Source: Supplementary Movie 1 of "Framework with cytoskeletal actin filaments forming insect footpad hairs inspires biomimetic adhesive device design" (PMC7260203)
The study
The authors ask how the hairy adhesive footpads at the tip of the Drosophila leg are made during metamorphosis, using labelled pupal legs, live imaging, gene knockdown and climbing tests, and they also build an artificial adhesive device.

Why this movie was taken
It is the basic live record of normal footpad development, without knockdown. A pupa with its puparium removed was imaged by confocal microscopy. The svp-GAL4 driver, which labels most footpad hair cells and some cells associated with the ventral side of the claws, expresses mCD8::GFP (green, membrane marker) and nuclear DsRed (red, nuclei). The caption writes the genotype as spa>, but also names svp-GAL4, and the genotype table gives svp>. Single panel, lateral view, distal to the right. One image every 20 min, stated as 23 h to 60 h after puparium formation (APF); 109 frames. No clock or scale bar is mentioned. Other green cells in view are not identified in the caption.

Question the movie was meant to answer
What happens to the shape and position of the labelled cells and their nuclei over this period of pupal development?

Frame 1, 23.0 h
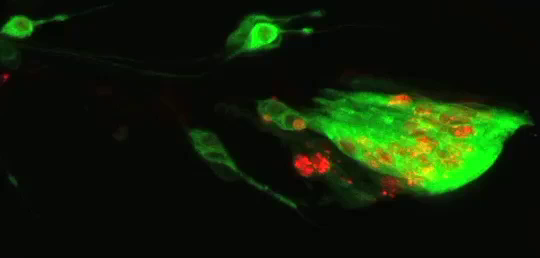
The tip of a pupal leg is building its footpad, the hairy pad beneath the claws that lets an adult fly cling to smooth surfaces. Insect hairs typically form when a cell pushes out an actin-supported extension and secretes cuticle around it, so the cell's shape becomes a template for the hard structure. Here svp-GAL4 marks most footpad hair cells, plus some cells on the ventral side of the claws. mCD8::GFP outlines their membranes and DsRed their nuclei, so the movie can test how the cells change shape and where their nuclei go as the pad is made.

At 23 h APF the labelled cells form one compact, wedge-shaped group, with no separate hairs resolved. Their nuclei crowd the middle and ventral part, while membrane is dense and nearly free of nuclei along the smooth distal-ventral margin. That margin is probably the apical side, from which hairs would grow, and the streaks tapering proximally are probably narrow basal cell parts.

The isolated cells nearby, each with a rounded body and a thin process, look like sensory neurons, with dendrites directed distally and fine axons running back up the leg. Granular DsRed clumps beside the pad might be debris taken up by blood cells; this frame cannot tell.

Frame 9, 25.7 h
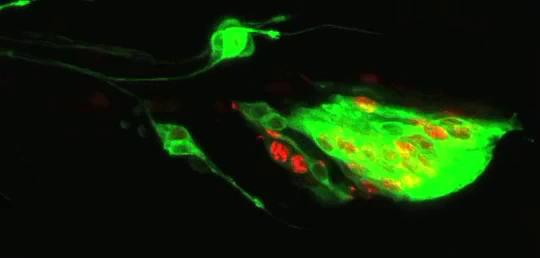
The footpad cells are still in a preparatory phase: their distal-ventral margin stays smooth, and no hair shafts extend. Nuclei now stand out as separate ovals, some ringed by membrane, and the nearly nucleus-free zone behind that margin looks somewhat deeper. The nuclei may be settling basally while the apical cytoplasm fills out, although saturated mCD8::GFP could hide deep nuclei. The GFP gain is mostly an early step, so it is weak evidence for rising svp-GAL4 activity.

Meanwhile the isolated cells move proximally about three times as far as the pad tip does, steadily widening the gap. This need not mean that the leg is lengthening: in other live imaging the tarsus has reached its full length by 15 h APF and mainly narrows from 15 to 27 h (PMC11611951). The neurons are probably being carried by this narrowing and by local tissue retraction.

A fine process from the ventral cell pair now visibly joins the fibre from the dorsal cluster, strengthening the sensory-neuron reading. The granular DsRed bodies reshape and separate into two rounded masses. Macrophage-like cells loaded with engulfed epithelial fluorophore look like such clusters of dots in the pupal tarsus (PMC11611951), so phagocytic blood cells fit well but are not proven.

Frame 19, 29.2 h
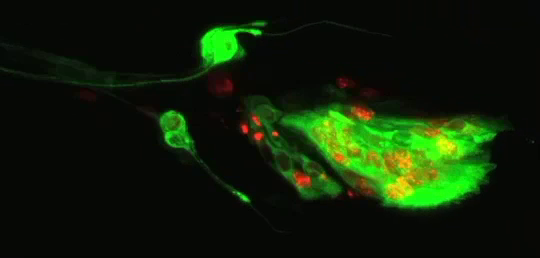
The footpad cells have begun to form hairs. Their distal-ventral margin, smooth at 25.7 h, roughens at about 27.5 h and by 29.2 h carries a row of short points, so this margin is indeed the side from which hairs grow. Each point is probably one cell's apical extension pushed out by actin, though actin is not labelled and single cells cannot be traced to single points. A notch also opens between the dorsal distal tip and the ventral fringe, perhaps separating claw-associated cells from hair cells.

The nuclei remain behind the fringe, so the membrane advances without them. More nuclei show DsRed, through reporter accumulation or less masking by mCD8::GFP; clear nuclear migration is not evident.

The gap between the neurons and the pad tip still widens, but at only about a quarter of its earlier rate, so the movement that separated them is running down as hairs appear.

Beside the pad, the two DsRed bodies travel ventrally, turn back dorsally, then give way to smaller fragments. This wandering strengthens the idea that motile phagocytes carry them.

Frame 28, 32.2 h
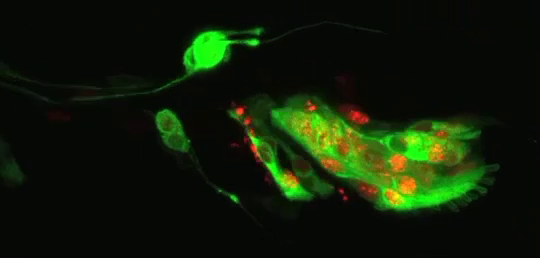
The footpad hairs are now growing out as true shafts. The short points along the ventral fringe separate into fingers by about 30.2 h and keep lengthening to 32.2 h, when each is a membrane-outlined process with a blunt, slightly broadened tip. The tips may already be taking on the flattened shape of adhesive hairs. Actin bundles probably support this growth, but they are unlabelled. Nuclei stay in the cell bodies, so the hairs are extensions of cytoplasm and membrane, not cells moving outward.

Within the pad, mCD8::GFP dims and the nuclei resolve as separate ovals, possibly through membrane redistribution or bleaching. The notch deepens as the dorsal distal lobe, probably claw-associated cells, draws back from the fringe.

The dorsal neurons' somata shift proximally while their dendrite tips barely move, so the dendrites stretch. In the small cell group proximal to the pad, DsRed bodies shift, elongate and fragment between frames, still consistent with phagocytes.

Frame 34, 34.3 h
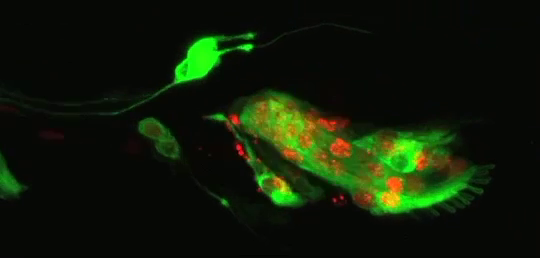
The footpad cells are now spreading their cell bodies proximally, away from the hairs, and nuclear migration is visible for the first time. One large DsRed-positive nucleus begins near the ventral distal group and moves proximally along the pad, slowly until about 33.6 h and then faster, while two nuclei behind the fringe shift only slightly. Microtubule motors or actomyosin could pull it, but neither is labelled, and the 20 min steps make its identity likely rather than certain.

The pad's proximal end also changes from a point into a rounded, nucleus-filled lobe. It advances farther than the nearby neurons move, while the hair fringe barely shifts, so general tissue drift cannot explain the elongation. The cells are probably stretching between anchored apical hairs and retreating basal bodies.

The hairs keep their broadened tips, while their shafts look slimmer and somewhat longer. Proximal to the pad, the small cell group draws out a thin proximal process, perhaps under the same tension.

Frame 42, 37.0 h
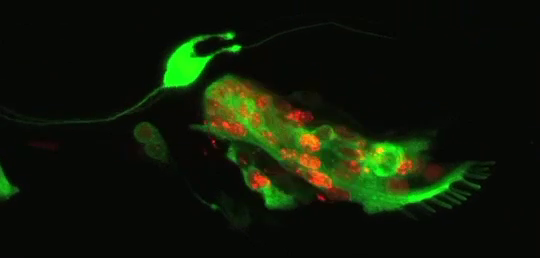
More footpad cells are moving their nuclei away from the hairs, apparently in sequence. Two bright DsRed nuclei behind the ventral fringe creep proximally until about 36.0 h. One then seems to cross most of the distance within a single 20 min step, and the other follows by 37.0 h, drawn out along the pad axis as if squeezing down a narrow cell. They end beside the large nucleus that left earlier. These jumps outpace the lobe, so the nuclei are probably moved within their cells and not only carried by them; motors and cytoskeleton are unlabelled. Dimmer nuclei stay between the fringe and the claw-associated cells.

The cell bodies keep extending: the pad's rounded proximal lobe, packed with nuclei, advances farther than the dorsal neurons. The ventral distal region loses its bright nuclei and narrows to a thin membrane arc, so bulk cytoplasm is probably shifting proximally too. The hair tips hold still while this arc draws back, so the hairs become slimmer, better separated and more exposed at their bases, with no sign of advance at the tips.

The small cell group's thin proximal process appears interrupted from about 36.0 h, and its cell-side stump shortens. It may have broken under tension, though leaving the imaged depth could look similar. Its far end now lies against the advancing pad.

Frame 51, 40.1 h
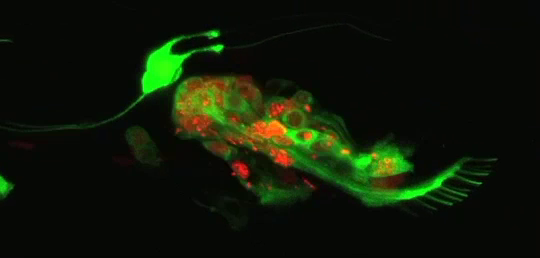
The footpad cells become elongated bridges, with hairs held at one end and nucleus-filled bodies at the other. The proximal lobe advances quickly until about 38.8 h, then nearly stalls, and the bright DsRed nuclei follow the same pattern, halting about 39.1 h. Nuclei and cell bodies therefore probably move together now, limited by remaining slack or by waning basal pull. The lobe swells, while the region distal to it thins into membrane strands leading toward the anchored fringe. The hair tips still do not move along the leg axis, yet the exposed shafts lengthen by roughly half as the membrane arc at their bases keeps drawing back. The shafts look slimmer, with less obvious broad tips; three-dimensional images of other pads show spatulate tips by 40 h (PMC10119690), so these are probably flattened tips seen edge-on.

The dorsal neurons keep moving proximally after the lobe slows, and their dendrite tips move with them, so some of the shift is probably wider tissue movement.

Rounded, ring-outlined cells with weak DsRed become prominent along the dorsal side from about 38 h; they could be labelled pad cells rounding up or blood cells carrying engulfed membrane. The ventral pair dims and its process fades, by degeneration, reporter loss or leaving the imaged depth.

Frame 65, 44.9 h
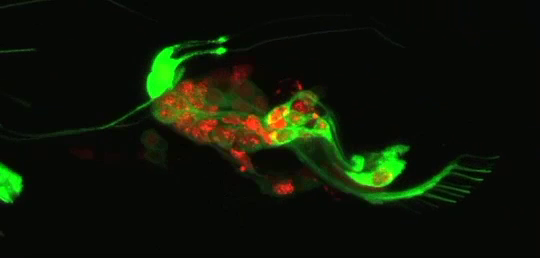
The footpad cells resume stretching, more slowly, and the labelled tissue sorts into two nucleus-filled groups. The proximal lobe advances from about 41 h until 44.2 h, then pauses, while the hairs stay fixed and the dorsal neurons stop and shift slightly distally, ending beside the lobe. Drift therefore cannot explain this phase; the cells are probably extending basally again. The lobe narrows proximally, and its nuclei resolve as mCD8::GFP dims. Dim, nearly nucleus-free membrane strands still lead to the fringe, and the hairs lengthen little.

By 41.8 h, brighter, ring-outlined cells have gathered into a compact group midway along the pad, joined by taut strands to the dorsal distal lobe. They are therefore more likely labelled epithelial cells, perhaps claw-associated, than the blood cells I considered earlier. The distal lobe keeps one nucleus as it narrows into a hook, so not every nucleus leaves.

Ventrally, a DsRed body travels distally until about 43 h, opposite to the lobe's movement, which fits a motile phagocyte.

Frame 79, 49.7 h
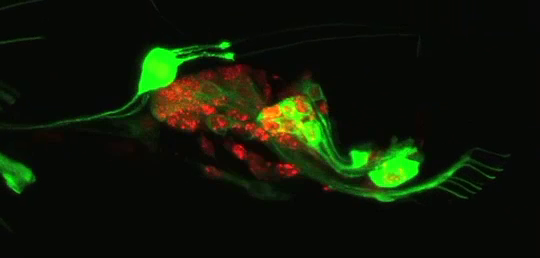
The footpad cells have largely finished stretching and seem to be moving from growth to hair shaping. The proximal lobe slips slightly distally until about 46.6 h, then returns, ending almost where it began. The fringe meanwhile moves steadily distally, as do the claw-associated cell and the neurons' dendrite tips, so this is probably wider tissue movement, not active hair-cell extension.

The hairs remain nearly straight until about 48 h, then bend, and by 49.7 h have wavy shafts and turned tips. Cuticle secretion may be shaping them, but confinement beneath the pupal cuticle could also bend them; cuticle is unlabelled.

In the lobe, DsRed becomes granular and nuclear outlines harder to see, perhaps through reporter aggregation or nuclear condensation; neither shows that cells are dying.

The claw-associated cell fills from a crescent into a plump polygon that keeps its nucleus. The small hook beside it becomes a bright block, joined by clearer parallel strands to the midway group, where mCD8::GFP brightens. These cells are thus diverging from the dimmer hair cells, which supports an epithelial, claw-associated identity.

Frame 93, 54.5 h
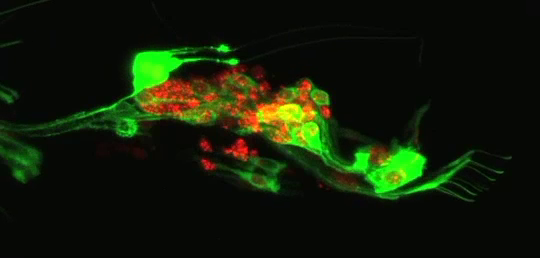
The footpad cells make one further, small extension. Their bodies creep proximally, mostly between about 51 and 53 h, then slow. The lobe moves roughly twice as far as the adjacent neurons while the hair fringe stays fixed, so drift explains only part of the advance; the net gain is just a few percent of the distance from lobe to hairs, far less than in the main stretching phase. The lobe narrows, and by 54.5 h its granular DsRed lies in elongated rows separated by membrane, suggesting that neighbouring cells are aligning along the leg axis. The hairs keep their wavy shafts and turned tips, consistent with cuticle already holding their shape.

Outside the pad, two spindle-shaped ventral cells become clearer in mCD8::GFP, the second by about 53.8 h, through new reporter expression or movement into the imaged depth. Nearby DsRed bodies converge and clump, which still fits phagocytes. Beside the nerve, a membrane-labelled body brightens from about 51.4 h and rounds into a ring, perhaps a blood cell or glia. The claw-associated cell keeps its nucleus as it becomes more angular, and a faint dorsal projection appears beside it, possibly part of the claw.

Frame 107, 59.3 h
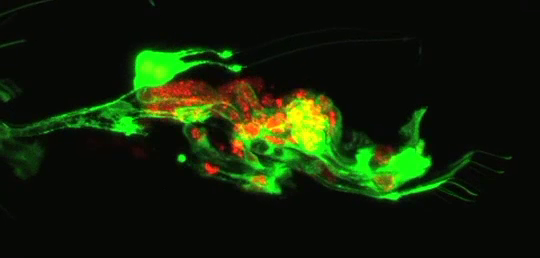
The footpad hair cells have now stopped stretching: the proximal lobe keeps its place beside the neurons and the hair fringe stays put, so the elongated architecture is essentially set. DsRed in the lobe stays finely granular. mCD8::GFP fades along several hair shafts while it rises in the lobe and the midway group, so general bleaching is an unlikely cause. Membrane may be withdrawing from hairs already held by cuticle, or the cuticle may be blocking light.

The midway group compacts and brightens in both reporters, mainly from about 56.9 h, hiding its nuclear outlines. Stronger svp-GAL4 output or cell crowding could explain this. The claw-associated membrane draws away from its nucleus, leaving it at the ventral-proximal edge, and the dorsal projection brightens and broadens, probably as part of the claw.

Ventrally, granular DsRed clumps become smoother bodies, several lying within newly visible, membrane-outlined cells. Some may therefore be nuclei of labelled cells, which weakens my phagocyte reading. From 57.6 h these cells' membranes spread into a network reaching the pad, perhaps tissue filling in beneath it. At about 58 h a bright mCD8::GFP sphere appears just beyond the proximal end of the most ventral cells and lies free by 58.3 h, probably a piece of membrane shed from them.

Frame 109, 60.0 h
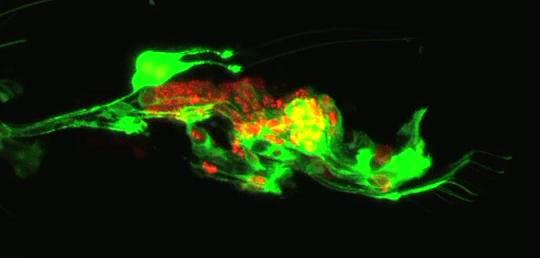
The footpad hair cells hold their elongated form to the end of the movie: the hair fringe stays in place and the nucleus-filled proximal lobe barely moves, so stretching remains stopped.

The clearest activity is ventral. The most proximal membrane-outlined cell, with its DsRed-positive nucleus, strengthens its strand to the underside of the lobe, which supports a continuous cell network reaching the pad. The small free mCD8::GFP sphere beside it fades by 59.7 h and is gone by 60.0 h; it was perhaps a membrane fragment that was cleared or drifted out of the imaged depth.

Overall, a compact group has become cells with hairs anchored distally and most nuclei far proximal. Hairs appeared before the nuclei moved, so their first outgrowth did not require that migration. Much of the later exposed shaft length, by contrast, arose while the cell bodies drew back from tips that held still. The forces behind both steps remain untested here.

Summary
Footpad hair cells of the pupal leg build adhesive hairs by extending one end of the cell while the nucleus-bearing body later moves the other way. At 23 h APF they form a compact wedge with a smooth distal-ventral margin. That margin roughens at about 27.5 h and carries separate hair shafts by 30-32 h. From about 33 h the DsRed-positive nuclei and cell bodies move proximally, fastest until about 39 h. The hair tips hold still meanwhile, and the shafts become slimmer and more exposed as the membrane at their bases draws back. Further basal stretching occurs at about 41-44 h, with only a slight extension at 51-53 h. By 60 h thin membrane strands link the hair fringe to a nucleus-filled lobe beside the dorsal neurons. The hairs bend after about 48 h and keep that shape, probably as cuticle stiffens; in other live imaging the external shape of the leg is nearly complete by about 50 h (PMC11611951). A brighter midway group and the claw-associated cells become distinct from the hair cells. Actin probably supports the hairs, since they look thin and patchy in the companion Act5C knockdown movie, where a proximal lobe still forms and moves back. Motors or actomyosin may move the nuclei, but none of these is labelled.

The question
The movie answers clearly at the tissue level and partly for single cells. The labelled cells change from a compact group (23.0 h) to cells with short distal hairs and nuclei still close behind them (32.2 h), then to strongly elongated cells with most nuclei proximal (40.1 h, kept through 49.7 and 60.0 h). Hair outgrowth therefore begins before the main nuclear migration, but much of the later exposed shaft length appears during it. The lobe outpaces the neighbouring neurons during the main phases, so drift alone cannot explain the elongation. Crowded nuclei, 20 min steps and shared markers prevent matching each nucleus to one hair, and the movie does not test mechanism or cuticle secretion.

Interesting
1. Nuclei leave in sequence, a large one at about 33.6 h and two more by 37.0 h, each starting slowly and then speeding up; one of them is drawn out along the pad axis as it goes. This could reflect release from an apical hold or a rise in pulling force. Confidence is moderate, because identities are inferred. Sparse clones with faster imaging, plus dynein, LINC-complex or myosin disruption, would test it.

2. The midway group brightens and sends parallel strands toward the distal lobe (from 41.8 h; clear at 49.7 h). A similar group with strands forms in the Act5C knockdown movie, so it is a regular part of the tip. It may be claw-associated epithelium, perhaps tendon-like: the long tarsal tendon arises from Stripe-positive cells at the junction of the last tarsal segment and the pretarsus (PMC6451353). I am confident that it diverges from the hair cells but unsure of its identity. Lineage tracing and Stripe labelling would test it.

3. Late ventral membrane-outlined cells form a network reaching the pad (57.6-60.0 h). They could be tissue filling in beneath it, blood cells or newly expressing epithelium. Macrophage-like cells that engulf epithelial cells do roam the pupal tarsus (PMC11611951), although that was shown at earlier stages. Confidence is low; hemocyte markers and a ubiquitous membrane label would distinguish these.

